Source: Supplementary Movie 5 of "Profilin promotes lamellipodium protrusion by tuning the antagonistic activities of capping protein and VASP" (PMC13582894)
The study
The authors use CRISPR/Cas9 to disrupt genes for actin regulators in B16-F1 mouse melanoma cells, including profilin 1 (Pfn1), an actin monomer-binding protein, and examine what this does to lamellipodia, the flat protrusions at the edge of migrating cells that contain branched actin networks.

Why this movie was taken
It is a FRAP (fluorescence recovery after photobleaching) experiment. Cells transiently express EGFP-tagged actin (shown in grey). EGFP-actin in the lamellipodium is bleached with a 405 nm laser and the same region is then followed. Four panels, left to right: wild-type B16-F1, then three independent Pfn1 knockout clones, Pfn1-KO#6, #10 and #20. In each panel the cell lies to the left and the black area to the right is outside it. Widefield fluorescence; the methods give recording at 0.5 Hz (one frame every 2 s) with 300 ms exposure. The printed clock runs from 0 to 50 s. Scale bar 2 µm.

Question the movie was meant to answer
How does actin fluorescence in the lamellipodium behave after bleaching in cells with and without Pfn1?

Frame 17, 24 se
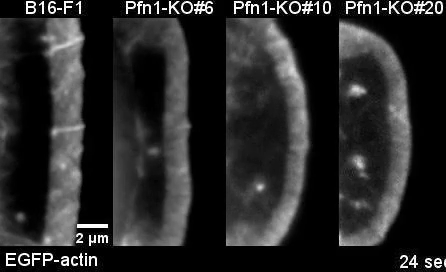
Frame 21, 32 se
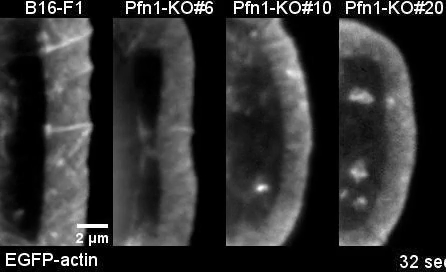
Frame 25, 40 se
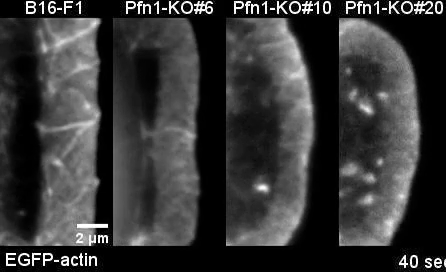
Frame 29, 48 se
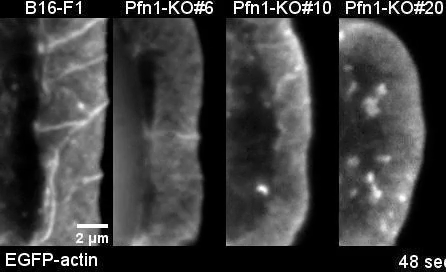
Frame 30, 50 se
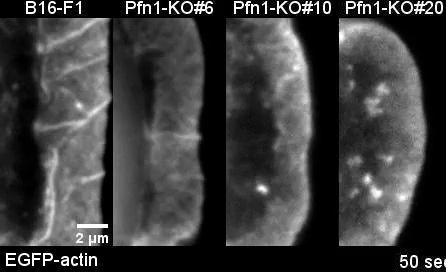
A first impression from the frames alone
A bundle parallel to the front condenses while the network behind and beside it empties. Seen: from about 42-44 s a bright bundle forms parallel to the edge near the band's rear. The labelled network between it, the Y's rear arm and the old dark strip becomes conspicuously dim, so the bundle becomes the local rear limit of labelled actin. Because the signal was incorporated after the bleach, the bundle is largely actin less than about 40 s old. Known: transverse arcs can form from lamellipodial actin with myosin II. Inference: branched network is here partly disassembled and partly gathered into an arc in under 10 s, a sharp lamellipodium-to-arc conversion rather than gradual flow. Local band width then stops reporting assembly.

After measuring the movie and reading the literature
Fresh cell-edge actin gathers into a cable
In one normal melanoma cell (one event), actin near the rear of the flat leading edge converged within about ten seconds into a cable parallel to the edge, an arc-forming event of a kind already described in this cell line.

First, what cannot be tested here: the cause. There is no myosin, adhesion or volume channel, and this is one event in one wild-type cell. It was not seen in the three knockout cells of this movie, nor clearly in the one wild-type EGFP-actin cell of Movie 4.

The cable itself is real. Between 40 and 50 s a ridge parallel to the edge grows from 24 to all 81 rows examined, and its excess signal nearly triples without saturation. It forms from things visible earlier: two knobs, and two faint strands 0.7 µm apart that close on each other and merge.

As it forms, network in front flows rearward faster, from 2.1 to a peak of 5.4 µm/min, while the rear is slow, and the local edge slows from 3.8 to 2.3 µm/min. Signal in a box around it rises 27 % while a control box stays flat. The increased inflow can supply this gain, though one interval leaves room for new assembly. Convergence of existing filaments is therefore the best reading.

Several measurements narrow it. Acceleration is not specific: three of three control row blocks in the same cell rise 1.8-2.2-fold at about 26-30 s with no bundle, against 2.3-3.4-fold in the three event blocks. The knobs do not approach each other, so no lengthwise contraction was seen. The Y's rear arm does not measurably fade. The dim wedge loses about 15 % mainly before bundling and then recovers slightly, and a rear zone above dims as well. So the first reader's sharp 'emptying and gathering' splits: gathering is supported, emptying is mostly ordinary rear disassembly plus contrast. The label is post-bleach, but dark old actin could be in the bundle, a small unbleached area lies at its lower end, and a membrane fold is not excluded.

The nearest paper opened, in the same cell line, shows myosin II entering knobs at the base of lateral filopodia, which merge into arcs. Modelling work cites microspike collapse into arcs even under blebbistatin. Active pull is thus only somewhat favoured over passive collapse.

In the passages, word searches and supplements I read, the source paper does not describe it. Supplementary Fig. 6C shows these same cells but stops 20 s after bleaching, before the event, so the published rates are unaffected. Only in late frames, in these rows, does the band's rear boundary stop reporting flow.

What remains new is modest: timing at 2 s resolution with bleach-dated actin. Myosin light chain imaging at this rate, with blebbistatin and more cells, would decide whether the flow rise is cause or coincidence.

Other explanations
1) New polymerisation in the bundle as main source, ~12 %. For: 44-46 s gain 23.9k against influx 23.1k; lower end leaves the frame. Against: influx suffices in the other intervals; strands visibly merge. 
2) Unbleached actin entering at the lower border, ~10 % contribution. For: a small unbleached area touches the bundle's lower end. Against: most length is in bleached rows; along-edge motion at row 210 mostly 0.1-0.7 px/frame. 
3) Focus or fold, ~10 %. Against focus: texture sharpness in front of the bundle 2.0-2.3 throughout, edge width flat to 46 s, signal gained; upper-row sharpness does rise 2.3 to 3.2 and edge width rises at 48-50 s, where the edge meets the panel border. A fold is not excluded: no phase or volume channel. 
4) Passive collapse by crosslinking, adhesion drag or clutch release without myosin, ~35 %; not distinguishable here. 
5) Stage drift or display rescaling: unlikely; upper rows neither gain nor surge at 38-46 s.

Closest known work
PMC2910478 (opened), nearest: B16-F1; myosin II enters knobs at the base of lateral filopodia, filopodia merge and become actin arcs; no arcs after blebbistatin. Same: knobs, merging strands, edge-parallel arc. Differs: 30 s frames, two colours, no bleach-dated actin, flow or mass. It also reports that most spikes not reached by myosin simply disappear. Left as new: only the 2 s timing and the post-bleach label. 
PMC8553091 (opened): model in which branched network at the lamellipodium rear rearranges into arcs; cites Koestler 2008 and Nemethova 2008 for microspike collapse into arcs even with blebbistatin (originals not read; a check unavailable). 
PMC3646481 Burnette 2011: unavailable, known as cited. 
PMC4714978, PMC2652108: abstracts only: arc lateral fusion; EGFP-actin bleaching in B16-F1.

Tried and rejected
Dim wedge as donor of the bundle: timing does not match. Drift, saturation, defocus, frame repeats as causes. Flow tracking in KO panels: estimates jump erratically, even changing sign in #20, so no KO flow comparison is claimed. First tracking at x=78, 28 s, gave a wrong sign; ignored. Interior dot jitters up to ~1 px/frame, so is no reference. Automatic Y-arm ridge noisy; 'arm consumed' not claimed. Tracker validated on synthetic 1-3 px shifts, 16/16 windows each.

